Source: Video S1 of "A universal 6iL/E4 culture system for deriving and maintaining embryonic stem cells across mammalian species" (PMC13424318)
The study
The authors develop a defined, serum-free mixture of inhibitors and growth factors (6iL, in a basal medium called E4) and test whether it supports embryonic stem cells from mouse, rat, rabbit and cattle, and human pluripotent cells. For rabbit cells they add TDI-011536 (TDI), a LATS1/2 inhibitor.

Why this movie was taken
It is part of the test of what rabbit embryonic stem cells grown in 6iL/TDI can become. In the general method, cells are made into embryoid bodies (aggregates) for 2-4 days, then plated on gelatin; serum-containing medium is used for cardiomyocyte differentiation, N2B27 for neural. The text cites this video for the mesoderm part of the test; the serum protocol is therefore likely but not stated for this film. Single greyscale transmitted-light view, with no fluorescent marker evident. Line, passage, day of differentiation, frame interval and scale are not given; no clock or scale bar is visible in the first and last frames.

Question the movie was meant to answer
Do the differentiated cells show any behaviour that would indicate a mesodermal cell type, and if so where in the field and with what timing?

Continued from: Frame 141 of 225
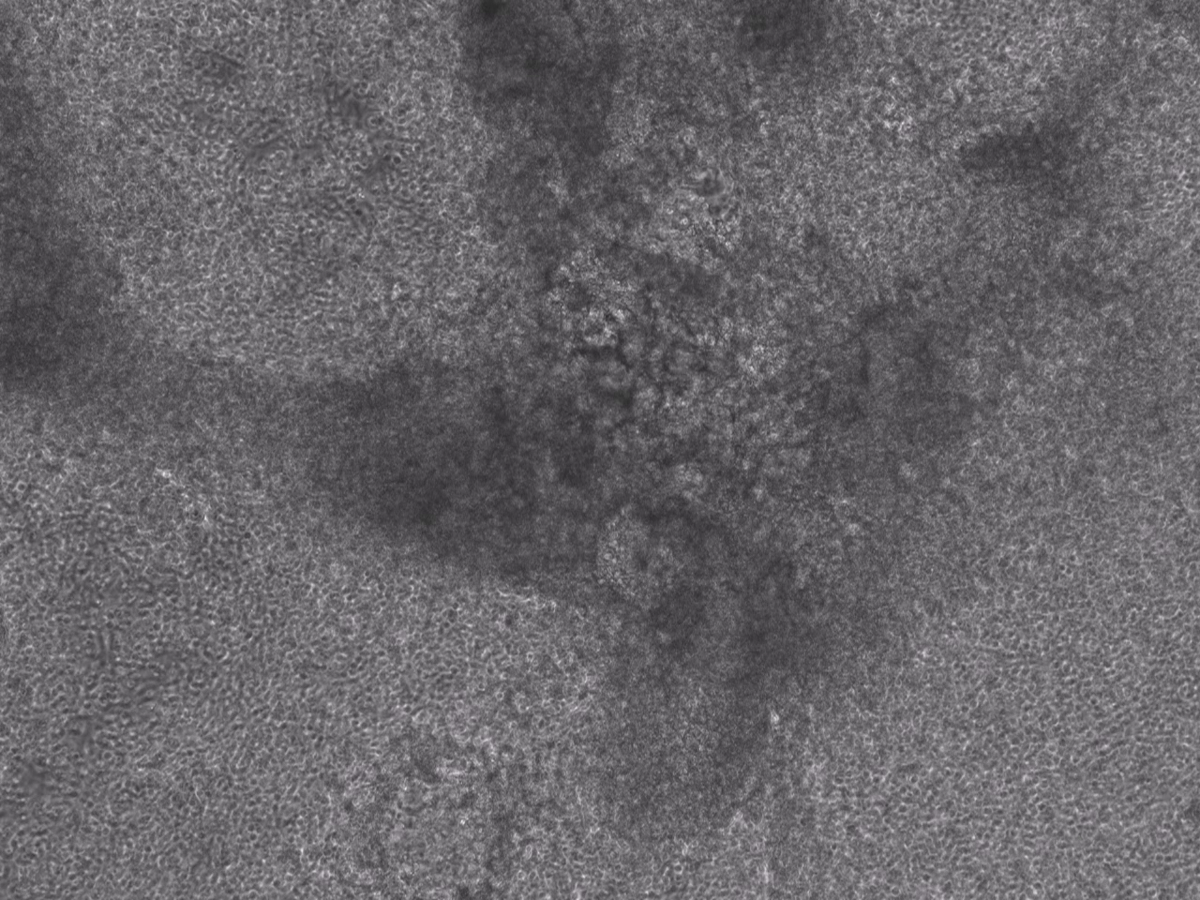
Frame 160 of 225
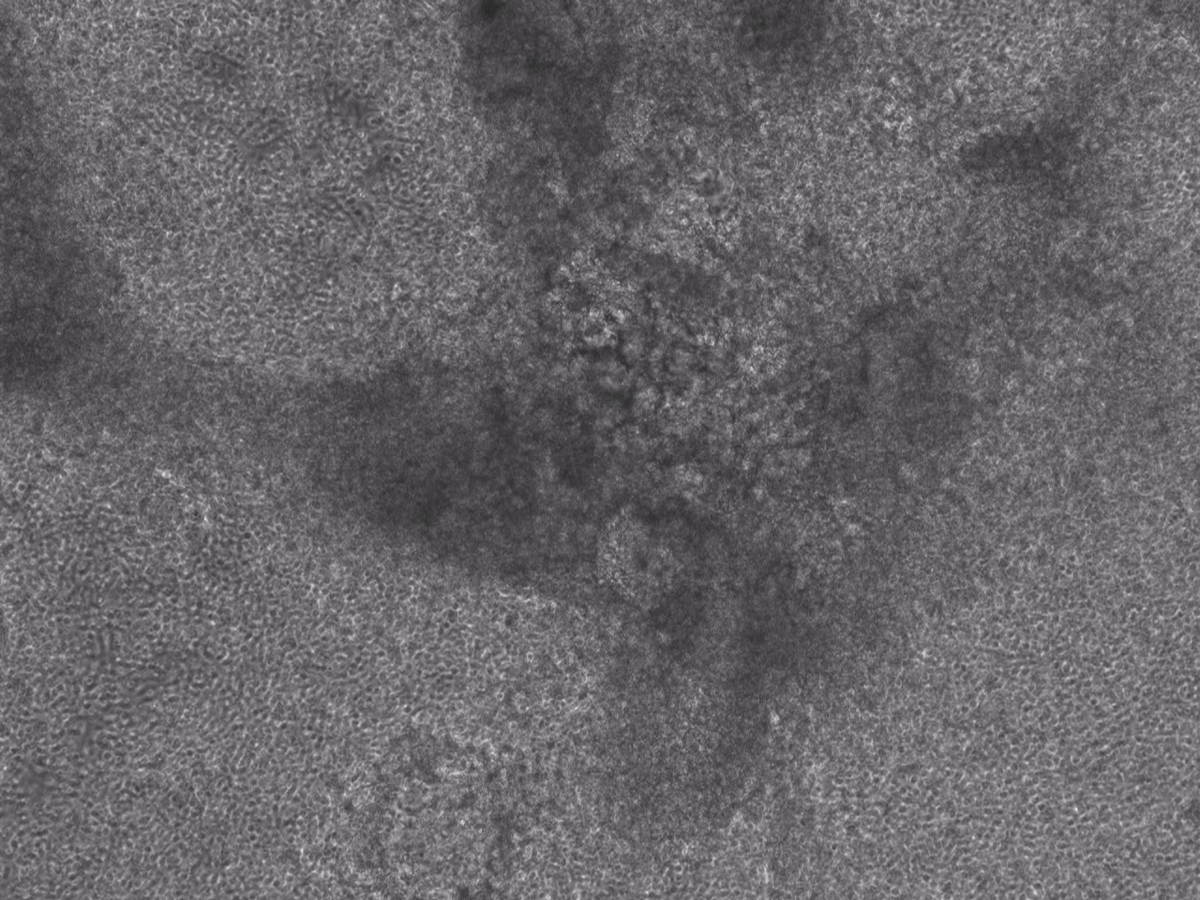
The patch beats once more, peaking around frames 145 to 146, and both halves contract closer together than in most earlier beats, with the half nearer the small rounded structure still just ahead. The contraction in the following half is slightly smaller than usual, a modest variation of the kind expected from beat to beat.

The strut stays still while the patch pulls. It may simply be passive tissue, or it may contain contractile cells held by dense tissue at both ends and by the gelatin-coated dish beneath, which could build tension while shortening very little, as muscle does when its ends are fixed. That is a guess. If the strut were electrically joined to the beating patch, a calcium signal should sweep into it with each beat even without movement; sarcomere staining would show whether it has the machinery to respond.

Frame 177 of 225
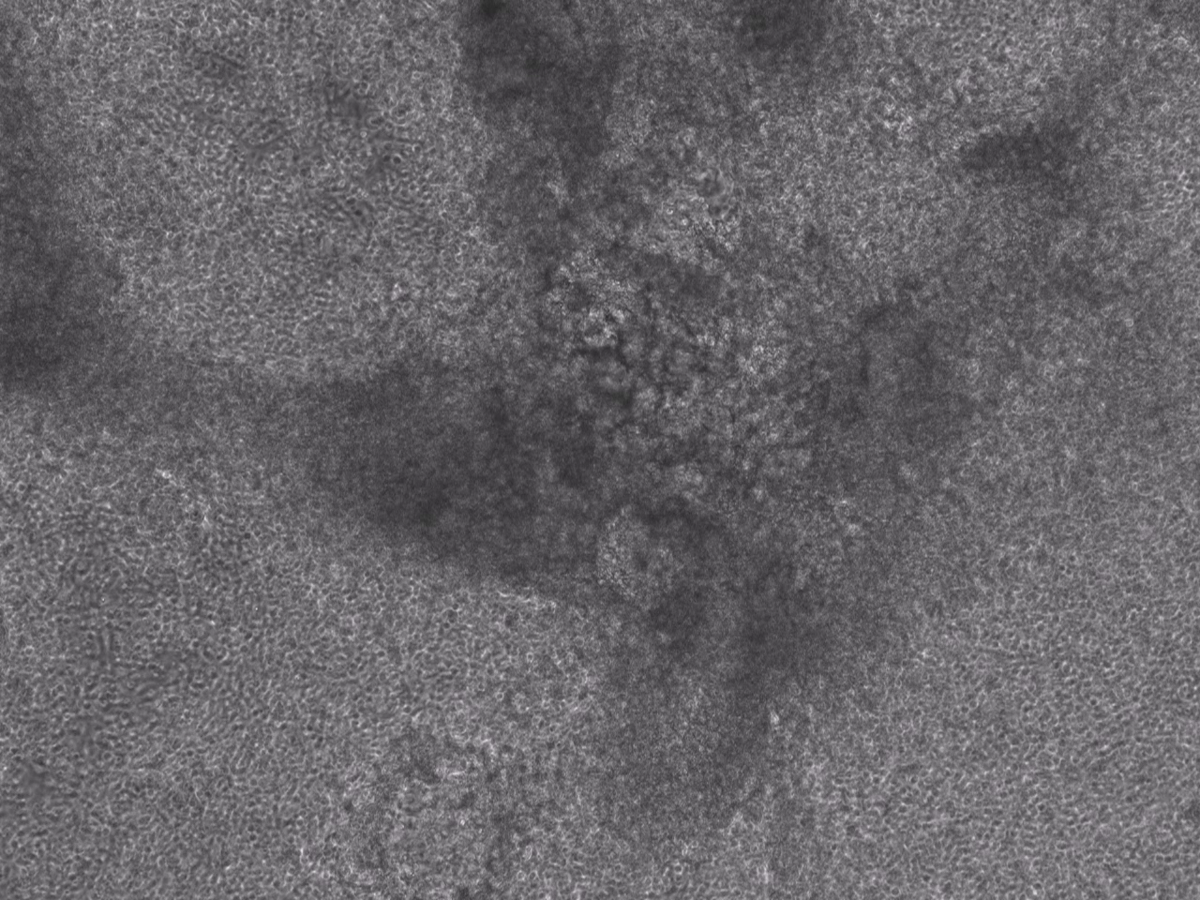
The patch beats again, peaking around frames 164 to 165. The wait was 18 to 19 frames, among the longest so far, but no beat is skipped and the contraction reaches its usual size. Small variation of this kind is normal when the time to threshold depends on pacemaker currents and calcium release that fluctuate from cycle to cycle; a failing or blocked impulse would instead leave a gap of about twice the length.

Outside the patch and its towed flank, the edge patch, the strut and the bright cell borders below it remain still. At the far rim of the coarse centre, beyond the beating cells, a smooth dark hollow has become slowly paler over many beats. Because this is gradual and does not follow the rhythm, it is not contraction; a small change in tissue height, or material drifting over it, would explain it better.

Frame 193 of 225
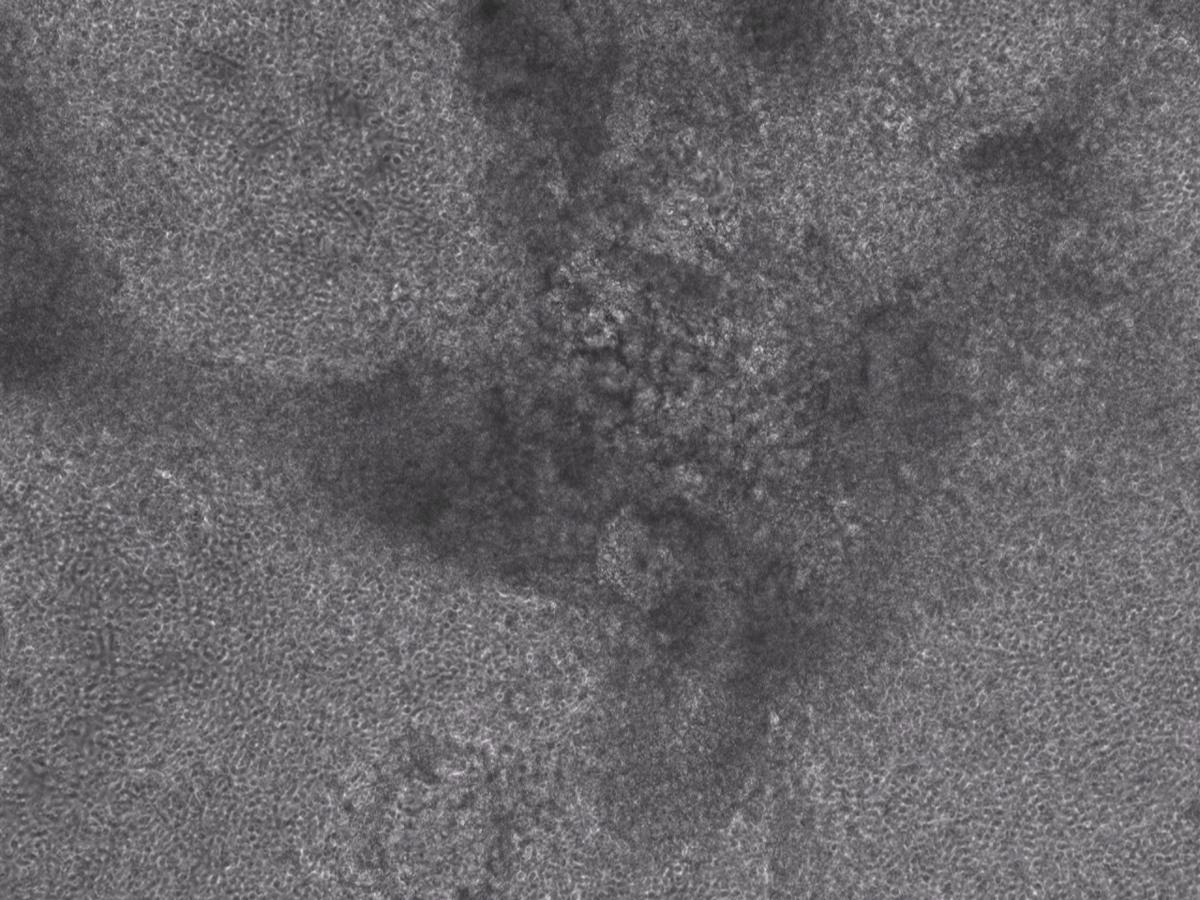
The patch beats for the eleventh time, peaking around frames 182 to 183, about 18 frames after the last. The half nearer the small rounded structure has started first in every one of these beats. A fixed leading side argues against independent cells that merely happen to beat at similar rates, because their order would wander. It suggests either one dominant pacemaker area whose impulse spreads to the rest, or one half that always responds mechanically sooner to a shared impulse.

The strut keeps its length and width, and the cell borders below it and along its upper margin are not pulled and released. The edge patch is still, and the small rounded structure, although close to the leading half, moves with the beat by only about a twentieth as much. The beating tissue is therefore sharply limited on that side, either by where contractile cells end or by stiff tissue that resists them.

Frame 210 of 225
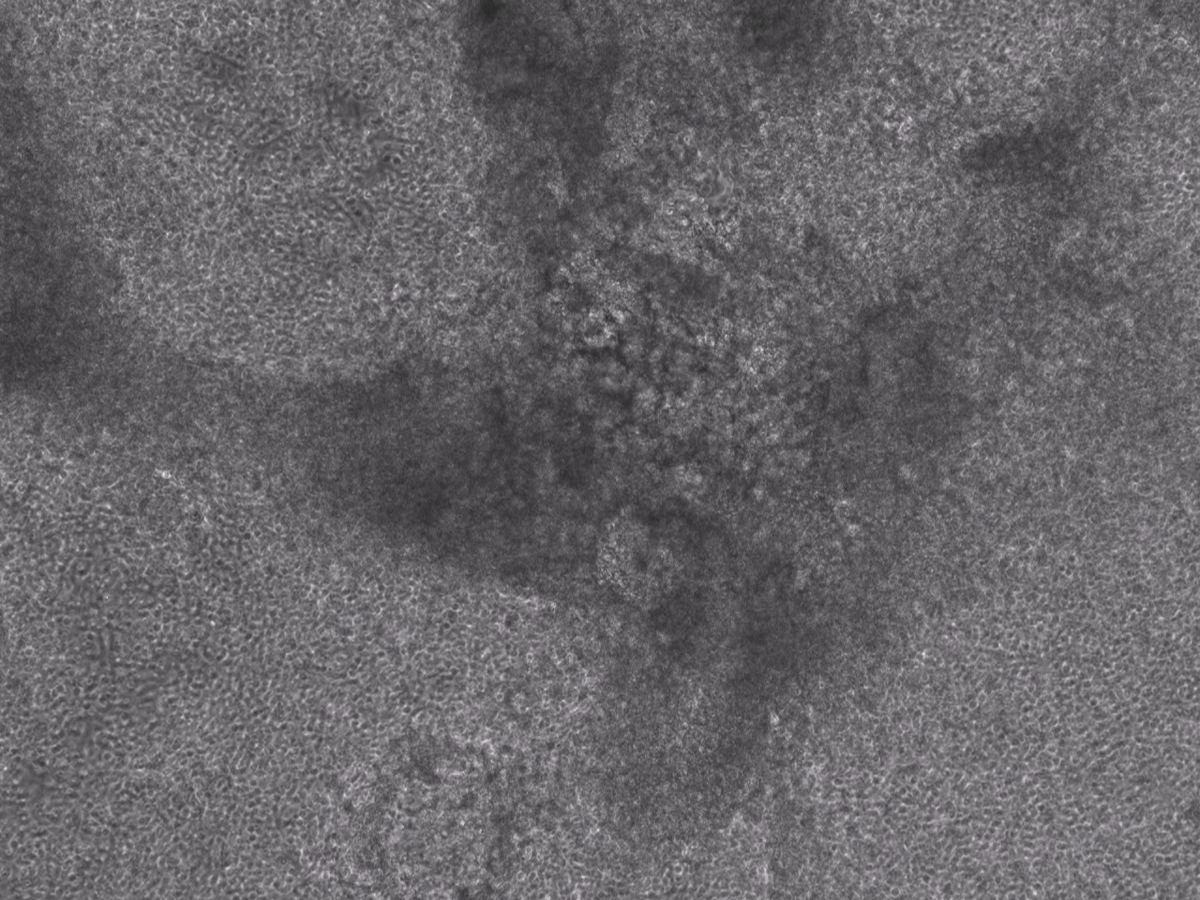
The patch in the coarse centre beats again, peaking around frames 199 to 200, 17 frames or so after the last and at its usual size. The beat has neither slowed nor weakened, so over this recording the cells keep up their calcium cycling and energy supply without visible fatigue. The strut, the sheet and the edge patch remain still. Their stillness cannot tell relaxed tissue from tissue under constant load, because steady tension shows no movement.

In the smooth hollow at the far rim of the coarse centre, a small ring-shaped outline gradually comes into view during this interval. It sharpens over many frames and not with the beat. A rounded cell, a bleb or a floating body coming into focus could look like this; I would not connect it with contraction.

Non-contractile mesodermal cells elsewhere in the culture would need markers to find.

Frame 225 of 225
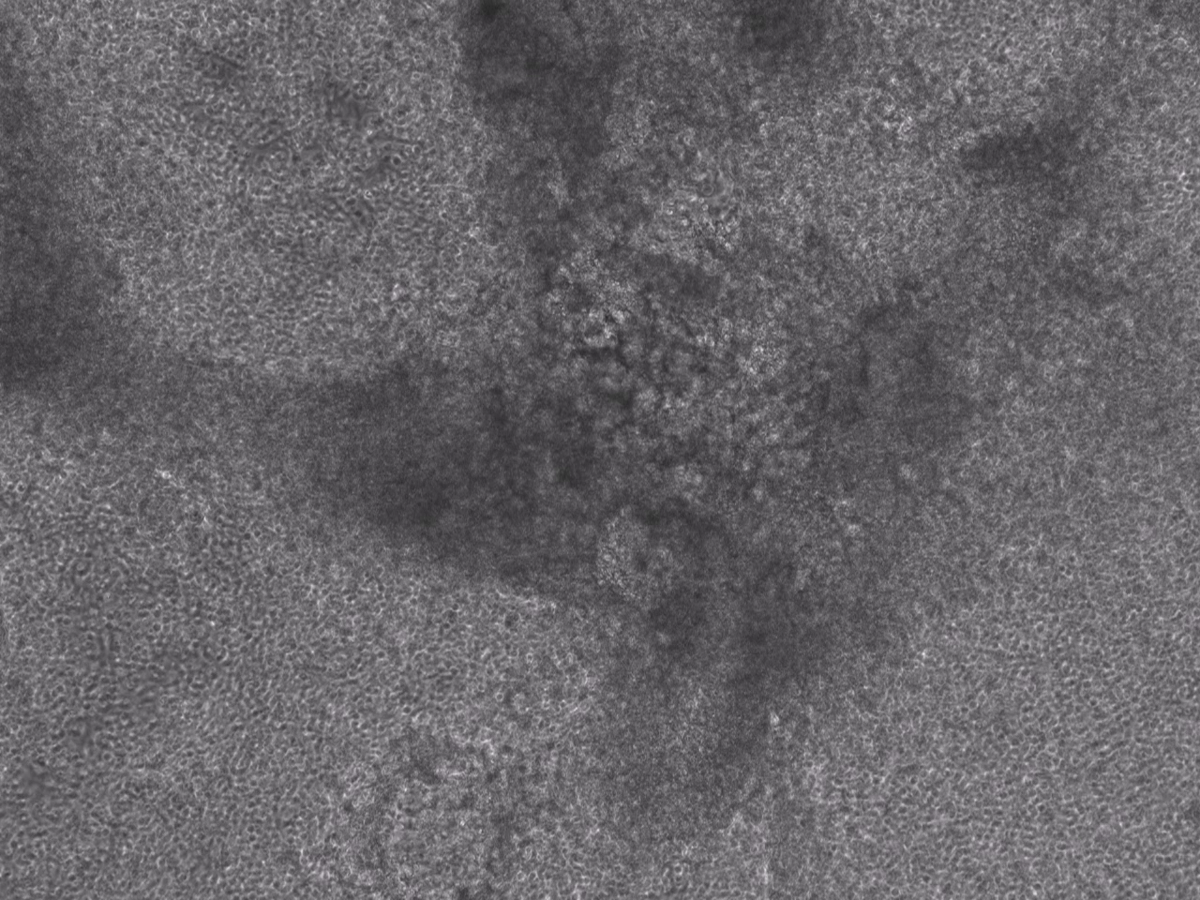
The patch in the coarse centre beats for the thirteenth time, peaking around frames 216 to 217, and has relaxed by the end of the movie. The half nearer the small rounded structure leads again, while the strut, the second dense patch and the surrounding sheet keep their places.

To the question posed, the culture therefore does show behaviour expected of a mesodermal cell type: a compact group of cells in the thick mass contracts spontaneously and regularly, about once every 17 frames, with a quick pull and a slower release. Spontaneous rhythm, steady beat size and a fixed order of movement fit cardiomyocytes coupled into one patch.

Movement alone does not name the cell. Cardiac troponin staining would test the identity, and calcium imaging would show whether an impulse really crosses the patch from the leading side. The movie gives no sign of contraction elsewhere, and non-contractile mesoderm is neither shown nor excluded.

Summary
This culture probably grew from plated embryoid bodies of rabbit embryonic stem cells. In such aggregates, Wnt, BMP and Nodal signals can direct some cells to mesoderm, and in other species part of that mesoderm becomes cardiomyocytes that beat as electrically coupled patches. Here a closely packed sheet surrounds a thick mass, whose struts reach into the sheet and join it to a dense patch at the edge of the field.

Throughout the movie, a patch in the coarse centre of the mass, about a sixth of the field wide, contracts and relaxes in a regular rhythm. I count thirteen beats, with a quick pull over two or three frames and a slower release over about five. Each moves the cells by less than a thousandth of the field's width, which makes it easy to miss by eye. The dark flank beside the patch is towed weakly; the strut, the edge patch and the sheet stay still. Bright specks in the sheet glide steadily in one direction without following the beat, probably because of flow in the medium or material out of focus. No cell visibly divides or crawls.

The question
Yes: the culture shows spontaneous, rhythmic contraction, which indicates muscle-like cells and fits cardiomyocytes, a mesodermal type. The site is the coarse centre of the thick mass. The beats peak near frames 8, 24, 42, 58, 75, 94, 111, 128, 146, 165, 183, 200 and 217, a mean spacing of 17.4 frames that varies by less than one frame (standard deviation). Without a frame interval this cannot be turned into a rate; at 15 to 30 frames per second, a guess, it would be about 50 to 100 beats a minute. Steady beat size and spacing fit cells driven by one impulse. Identity is inferred from behaviour: skeletal myotubes from stem cells can also contract spontaneously (PMC4672046), so cardiac troponin staining is still needed. Stillness elsewhere does not exclude non-contractile mesoderm.

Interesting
1. The half of the patch nearer the small rounded structure starts first in all thirteen beats, by 0.5 to 1.8 frames (mean 1.4). This could be a pacemaker area from which an impulse spreads through gap junctions, or a difference in stiffness and load. The order is well supported; the cause is a guess. Fast calcium or voltage imaging, with and without a gap junction blocker, and again with contraction stopped by blebbistatin, would distinguish these.

2. The strut that joins the two dense masses does not move measurably with the beat, although it leaves from a flank that does. It may be passive, electrically separate, or contractile but held at both ends. Calcium imaging of the strut, laser cutting to measure recoil, and troponin and smooth muscle actin staining would tell these apart.

3. A small rounded structure with a paler, granular side persists beside the beating patch yet moves with the beat by only about a twentieth as much. It could be an epithelial cyst or a cluster of dying cells, and its stillness suggests either stiffness or weak attachment to the beating cells. Near the far rim of the coarse centre, a small ring-shaped outline appears late in the movie, independent of the beat; it may be a rounded cell, a bleb or a floating body coming into focus. Confocal sections stained for E-cadherin, ZO-1 and cleaved caspase-3 would help identify the rounded structure.

